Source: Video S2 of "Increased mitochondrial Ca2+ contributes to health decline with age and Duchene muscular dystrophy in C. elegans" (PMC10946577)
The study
The authors image body wall muscle of living C. elegans to ask what mitochondrial calcium does in muscle during ageing and in a muscular dystrophy model, and test the role of MCU-1, the mitochondrial calcium uniporter, a calcium channel of the inner mitochondrial membrane.

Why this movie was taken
It compares two genotypes side by side: left, WT (goeIs3; aceIs1); right, the null mutant mcu-1(ju1154) with the same reporters. Both express in body wall muscle the cytosolic calcium indicator GCaMP (green) and the mitochondria-targeted calcium indicator mtGECO (red); each is brighter when calcium rises in its compartment, and overlap looks orange to yellow. Adults (day 4 for WT; the mutant's age is not clearly stated) were immobilised with polystyrene microspheres, without stimulation described. Time-lapse spinning disk confocal, both colours simultaneously, one image per second for 1 min, played at 10 fps. No clock; scale bar 5 µm. Text is printed below the panels.

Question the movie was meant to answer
How do cytosolic and mitochondrial calcium signals behave over time in muscle with and without MCU-1, and how do the two signals relate to each other?

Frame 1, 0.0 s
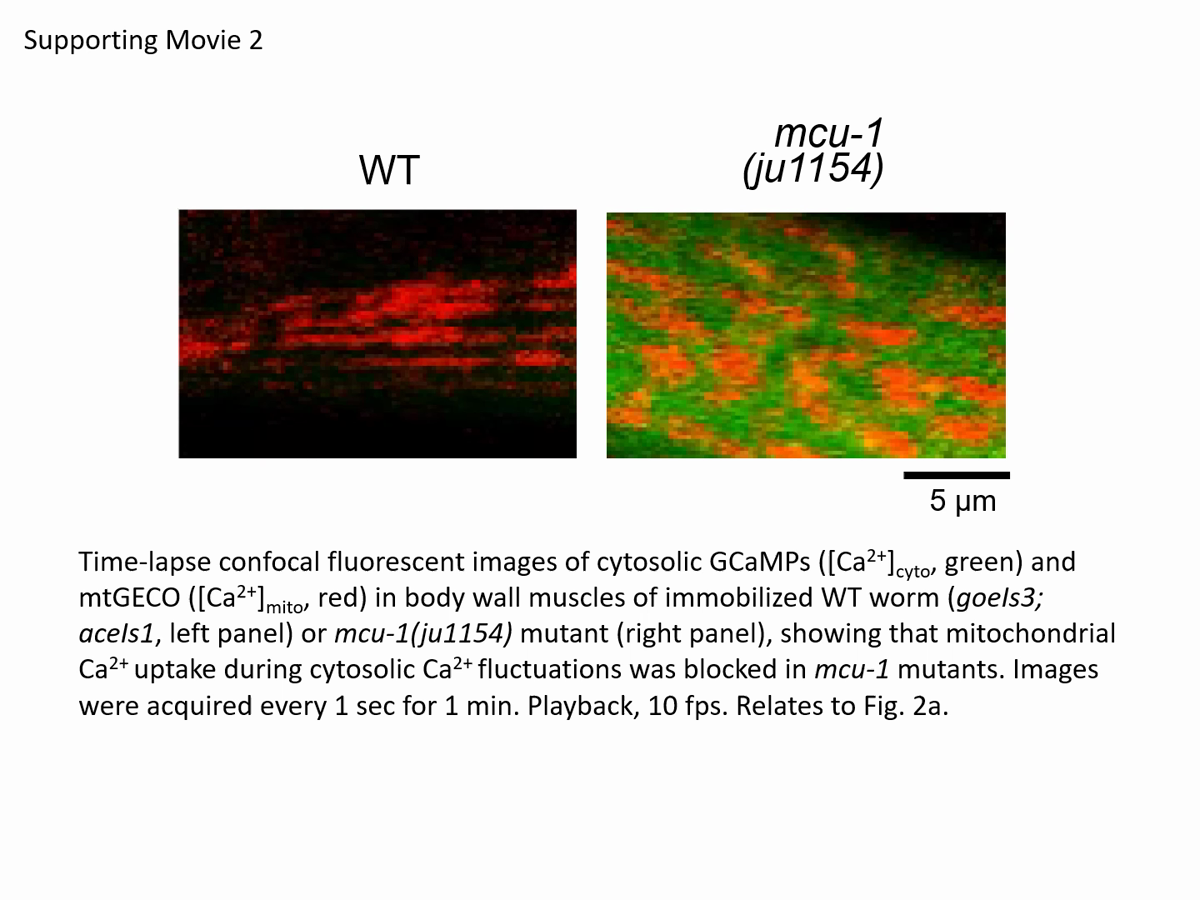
Body wall muscle drives the worm's crawling. Motor neurons excite it, calcium enters through voltage-gated channels and is released from the sarcoplasmic reticulum, the myofilaments contract, and pumps then clear the cytosol. Mitochondria packed among the contractile machinery can take up part of each calcium rise through MCU-1, drawn by the negative potential across their inner membrane. Modest uptake is known to stimulate ATP production in other cells, while overload damages mitochondria. GCaMP in the cytosol and mtGECO in the matrix let the movie ask whether a cytosolic rise reaches the matrix, and whether it can without MCU-1.

The WT muscle starts in a quiet state: GCaMP is almost dark, so cytosolic calcium is probably low, while mtGECO lights slender mitochondria aligned in parallel, probably along the myofilaments. The mutant muscle starts with GCaMP bright throughout its cytosol, surrounding shorter, blockier mitochondria that also carry mtGECO signal. It may have been caught during a calcium rise, or rest at a higher level. Reporter expression, focal depth and display scaling could also differ, so absolute brightness cannot be compared between worms. Likewise, mtGECO signal in the mutant does not show uptake, because the indicator has baseline fluorescence. The informative measure will be change within each muscle.

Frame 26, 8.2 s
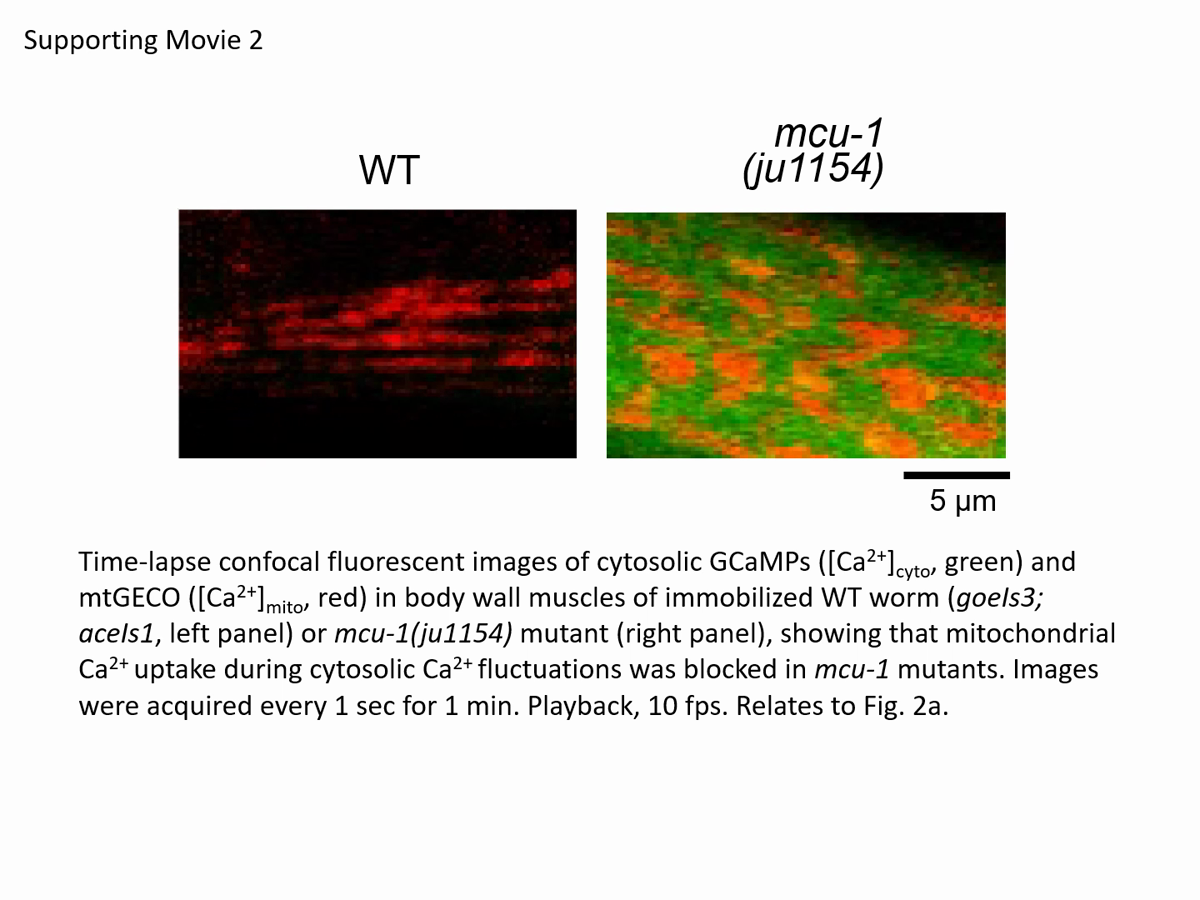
The mutant muscle is active: its cytosolic calcium falls and rises within seconds. GCaMP dims to a low at 3 to 4 s, brightens by about half throughout the visible cytosol to a peak near 6 s, and has lost nearly half of that gain by 8 s. The mitochondria hold their positions, so a focus shift is an unlikely cause. A rise this broad probably reflects spontaneous electrical activity that opens voltage-gated channels, with release from the sarcoplasmic reticulum adding to it, followed by pumps clearing the cytosol. Even at the low GCaMP stays visible, so a raised resting level or stronger expression remains possible.

The mutant's mtGECO signal shows no clear rise with this transient. Signal over its mitochondria increases by only a few percent at the peak, no more than between them, as overlapping GCaMP light would produce. This fits a matrix cut off from brief cytosolic rises without MCU-1, though a small or slow uptake could be missed.

The WT muscle fires no transient but is still settling. A faint GCaMP trace fades over the first few seconds, mtGECO falls steadily by about a tenth, and the mitochondria slide slightly along the fibre. This may be the tail of a rise that preceded the recording, with the matrix unloading and the muscle relaxing, although bleaching could also lower mtGECO.

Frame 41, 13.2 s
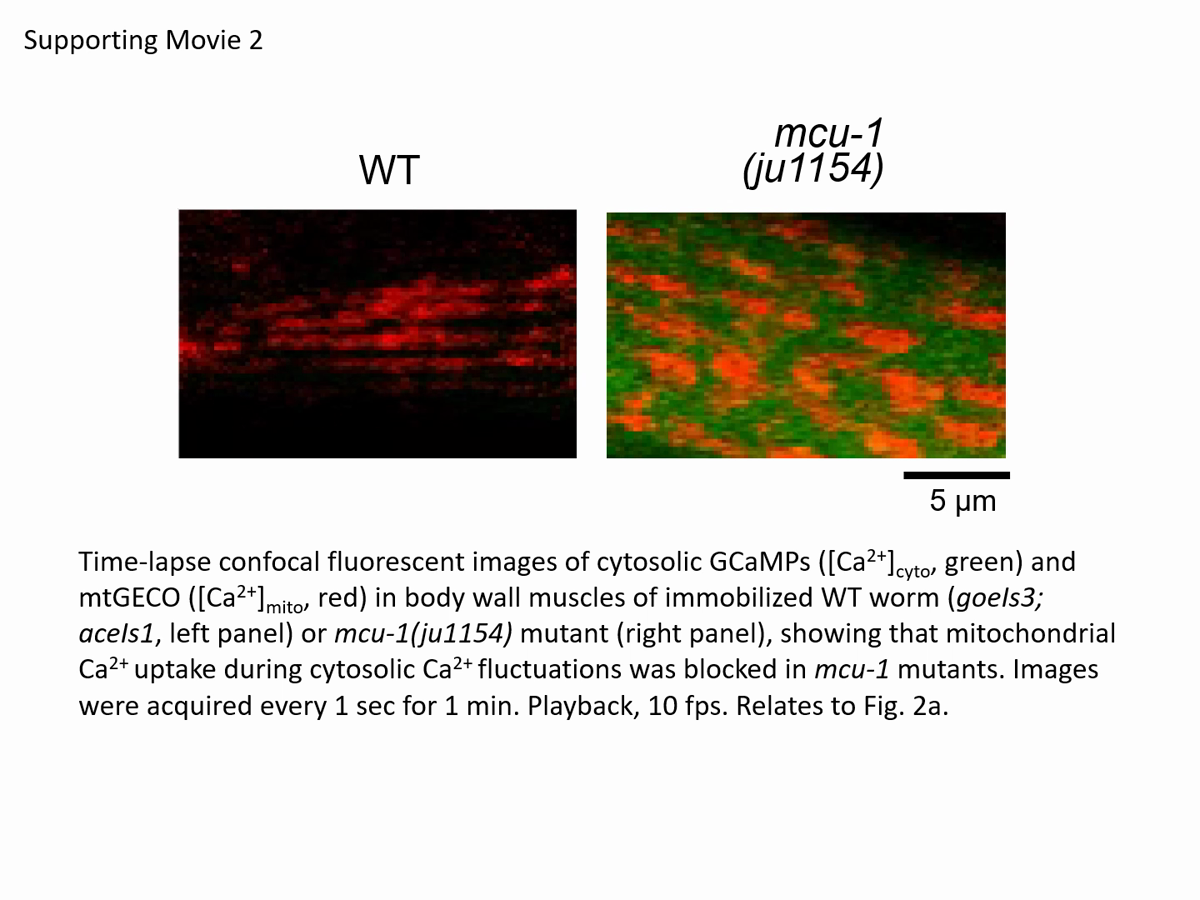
The mutant muscle is recovering from its transient, with cytosolic calcium falling gradually over about 5 s. GCaMP dims across the whole visible cytosol with no new rise, while the mitochondria largely keep their positions. Calcium is probably being pumped back into the sarcoplasmic reticulum by SERCA and out across the plasma membrane. Some bleaching of GCaMP could add to the dimming. Whether losing MCU-1 slows this clearance cannot be judged without a WT transient for comparison.

The mutant's mitochondria show no clear delayed mtGECO rise during the recovery, which weakens the possibility of a slow uptake that lags the cytosol by a few seconds. As GCaMP fades, the mixed signal over the mitochondria gives way to mtGECO alone, supporting the view that it came from overlapping cytosolic light.

The WT cytosol remains quiet, with GCaMP almost dark, while mtGECO keeps drifting down by nearly another tenth. The matrix may still be losing calcium loaded before the recording, but bleaching would look the same, and there is still no test of MCU-1-dependent uptake.

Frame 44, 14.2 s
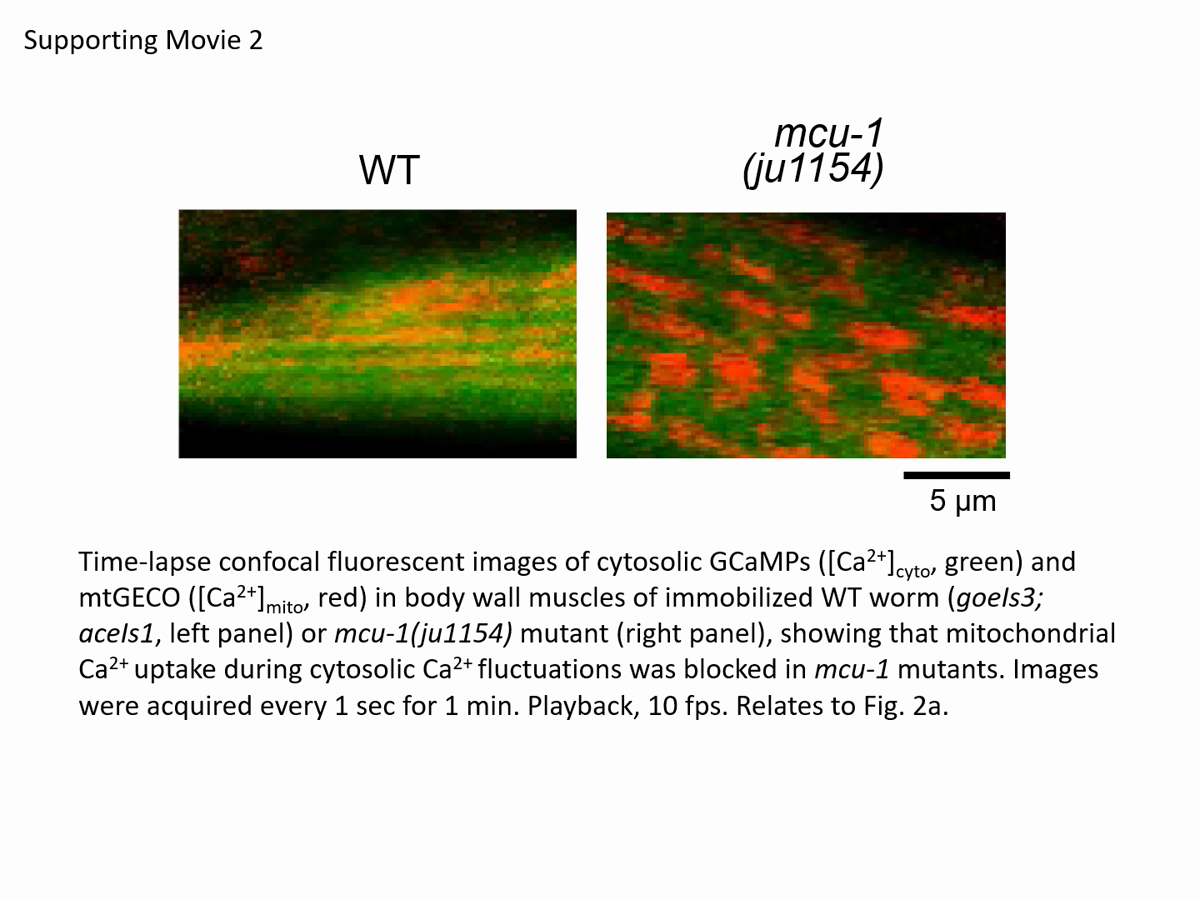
The WT muscle has now fired its own cytosolic calcium transient and contracts with it. Within about one second GCaMP goes from almost dark to bright through the whole visible width of the muscle, with no wavefront resolved at this sampling. In the same image the mitochondria slide along the fibre, by about half a micrometre in the middle and about one at one end. This uneven shift suggests local shortening rather than simple displacement of the whole worm. An abrupt, cell-wide rise fits spontaneous electrical firing through voltage-gated channels, probably with some sarcoplasmic reticulum release; patch recordings of WT worm muscle show spontaneous bursts of about ten action potentials, roughly one burst per 10 s [PMC8937234].

This is the first test of uptake with MCU-1 present. Signal over the WT mitochondria jumps, as expected if calcium enters the matrix along with the cytosolic rise. However, it jumps by nearly as much between them, so GCaMP light in the mtGECO channel could account for most of the change, and uptake is only suggested. An mtGECO signal that stays raised after GCaMP falls would be stronger evidence.

The mutant muscle keeps recovering: GCaMP dims slightly further, and its mitochondria show no clear mtGECO rise.

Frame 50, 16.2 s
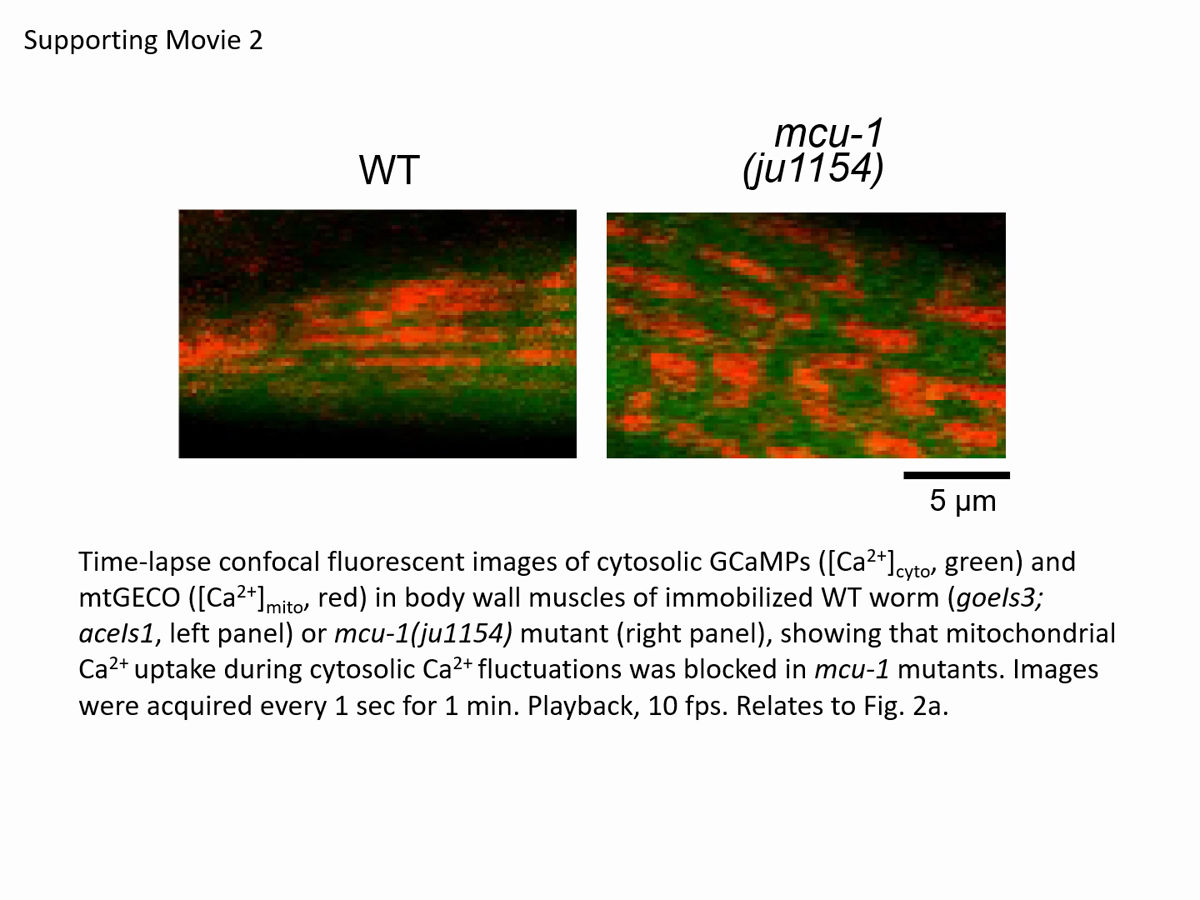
The WT muscle is now beginning to clear its cytosolic transient. GCaMP holds its peak level for about a second, without dimming, then falls across the whole muscle to about half by 16 s. A plateau lasting longer than a single action potential suggests sustained or burst firing; once entry and release slacken, SERCA and plasma membrane pumps dominate.

The WT mitochondria keep a strong mtGECO signal while GCaMP halves, so they stand out again as distinct strands, still displaced along the fibre by the contraction. Leaked GCaMP light should have halved too and therefore cannot account for most of that signal. A matrix that took up calcium through MCU-1 and exports it more slowly would look like this, but half the cytosolic signal remains, so the gain over the quiet state is not yet cleanly visible.

The mutant muscle changes little, with moderate GCaMP and no clear mtGECO rise. The WT fall is much steeper than the mutant's earlier recovery, which took about 5 s to lose a comparable share of its gain; mitochondrial uptake might help, but single events with different durations and starting levels cannot show that.

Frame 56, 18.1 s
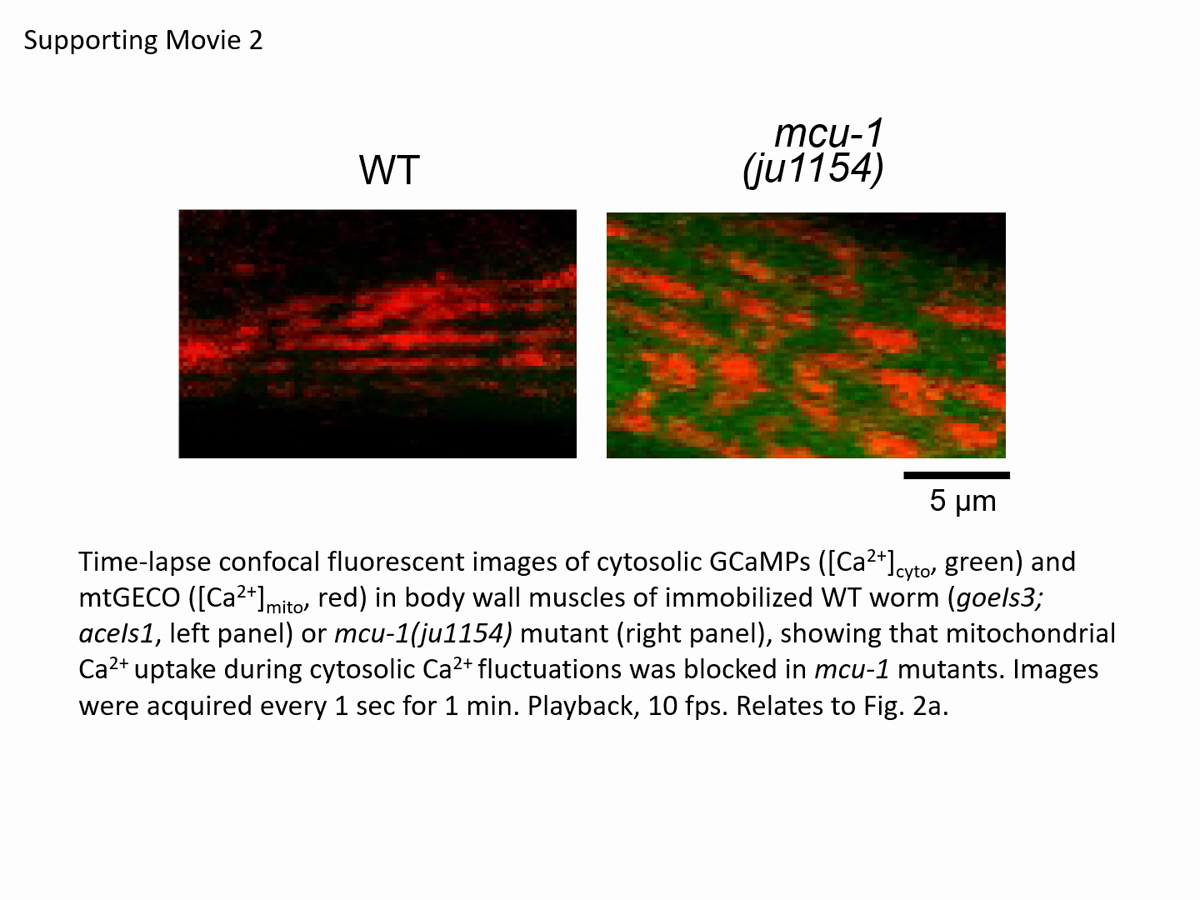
The WT muscle has nearly finished clearing its cytosol, about four seconds after the transient began. GCaMP drops to about a quarter of its peak by 17 s and little more than a tenth by 18 s, so the pumps have brought cytosolic calcium close to its earlier quiet level. The mitochondria start sliding back along the fibre, as the contraction relaxes.

The WT mitochondria still carry a strong mtGECO signal, roughly a third above the level just before the transient, and it has lost only about a tenth since 16 s. With so little GCaMP light left to leak in, this gain comes from the matrix. Because the strands regained contrast as the cytosol emptied, the matrix load seems to have outlasted the cytosolic peak by seconds, as expected for calcium that entered through MCU-1 and leaves more slowly; slow decay is also known from mitochondria of mammalian muscle [PMC9297197]. Slow calcium release by mtGECO itself could prolong the signal. A continued decline while the cytosol stays quiet would separate a calcium load from indicator baseline.

The mutant muscle holds moderate GCaMP with no new transient, and its mitochondria show only small shifts and no clear mtGECO change. Its cytosolic signal seems to have levelled off rather than falling to near darkness.

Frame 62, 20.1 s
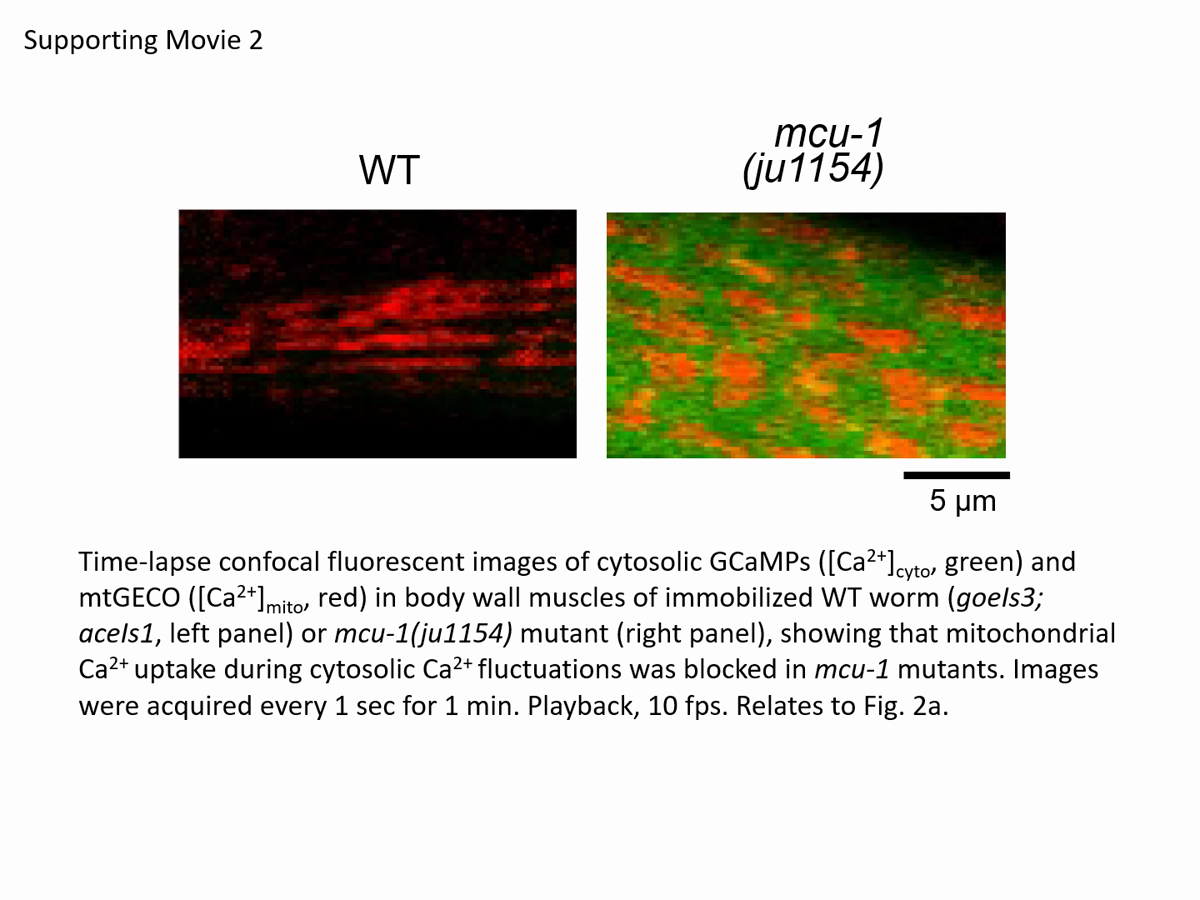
The mutant muscle has begun a second cytosolic calcium rise, starting from its moderate plateau. GCaMP brightens throughout the visible cytosol by 19 s, then climbs further by 20 s. Renewed spontaneous excitation, with calcium entering and being released faster than the pumps clear it, probably drives this. The rise builds over about two seconds, unlike the WT's one-second jump, but it starts from a higher level, so the two speeds cannot be compared directly.

The mutant's mitochondria turn more orange and the thinner ones yellower, as before when GCaMP light overlapped them, with no clear mtGECO gain. A second cytosolic rise without an obvious matrix response strengthens the case that uptake needs MCU-1, although this one may not have peaked.

The WT cytosol stays quiet while its mtGECO signal appears to fade slightly. That would fit slow calcium export from the matrix, but the change is small and bleaching could contribute.

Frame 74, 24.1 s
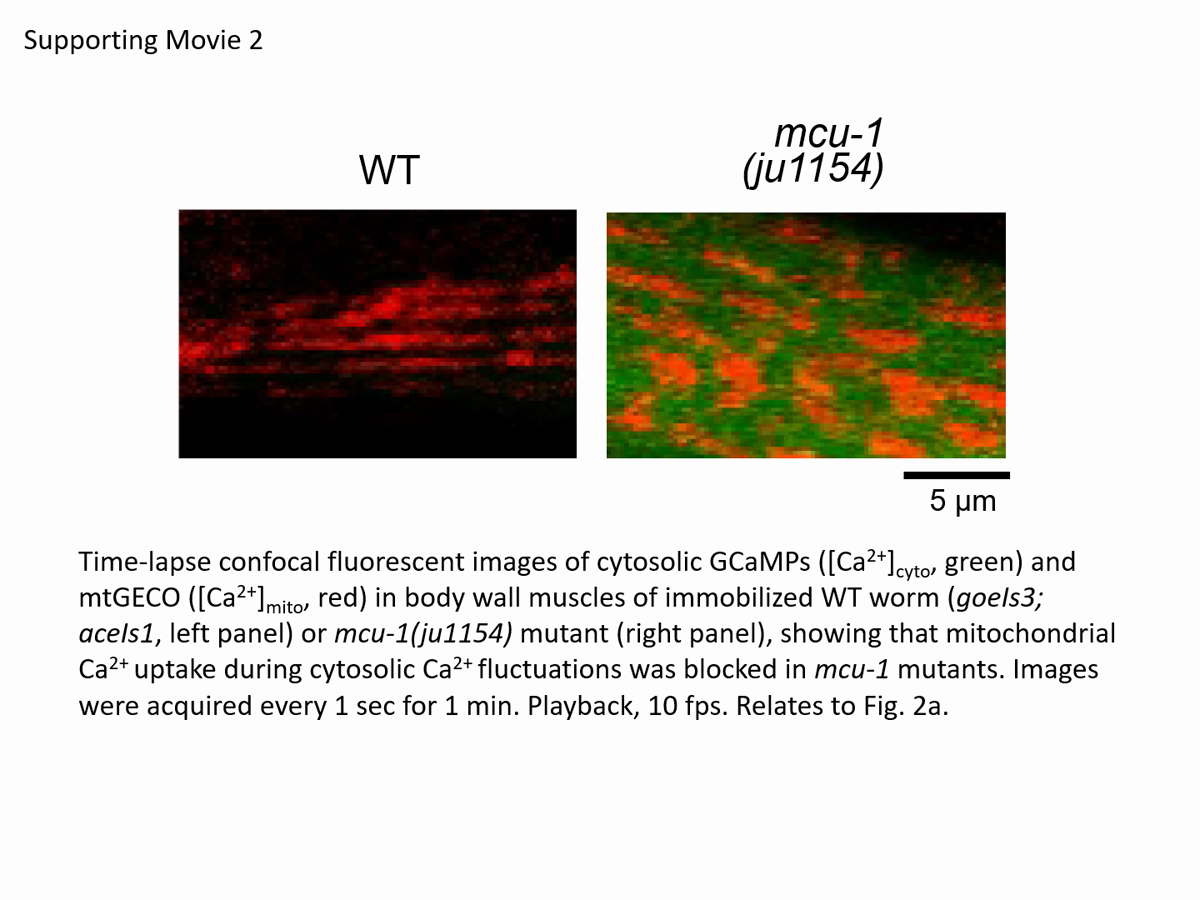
The mutant muscle's second cytosolic rise peaked near 20 s and is now being cleared. GCaMP dims throughout the visible cytosol step by step over about four seconds, losing roughly two thirds of the gain, and is still falling at 24 s. Pumps are probably outpacing entry and release again. A cytosol that stays visibly lit fits a raised resting calcium or unfinished clearance, but stronger reporter expression would look the same.

The mutant's mitochondria lose the added light as GCaMP falls, with no clear mtGECO gain during or after the peak. This completes a second transient without a detectable matrix response, as expected if uptake needs MCU-1.

The WT mitochondria keep fading while their cytosol stays nearly dark, and the thinner strands are now noticeably dimmer than at 20 s. This gradual decline supports a matrix unloading calcium taken up during the transient. The strands also continue sliding back along the fibre as the muscle relaxes, so a change of focus, or bleaching, could contribute, although the mutant's mtGECO shows no matching fade.

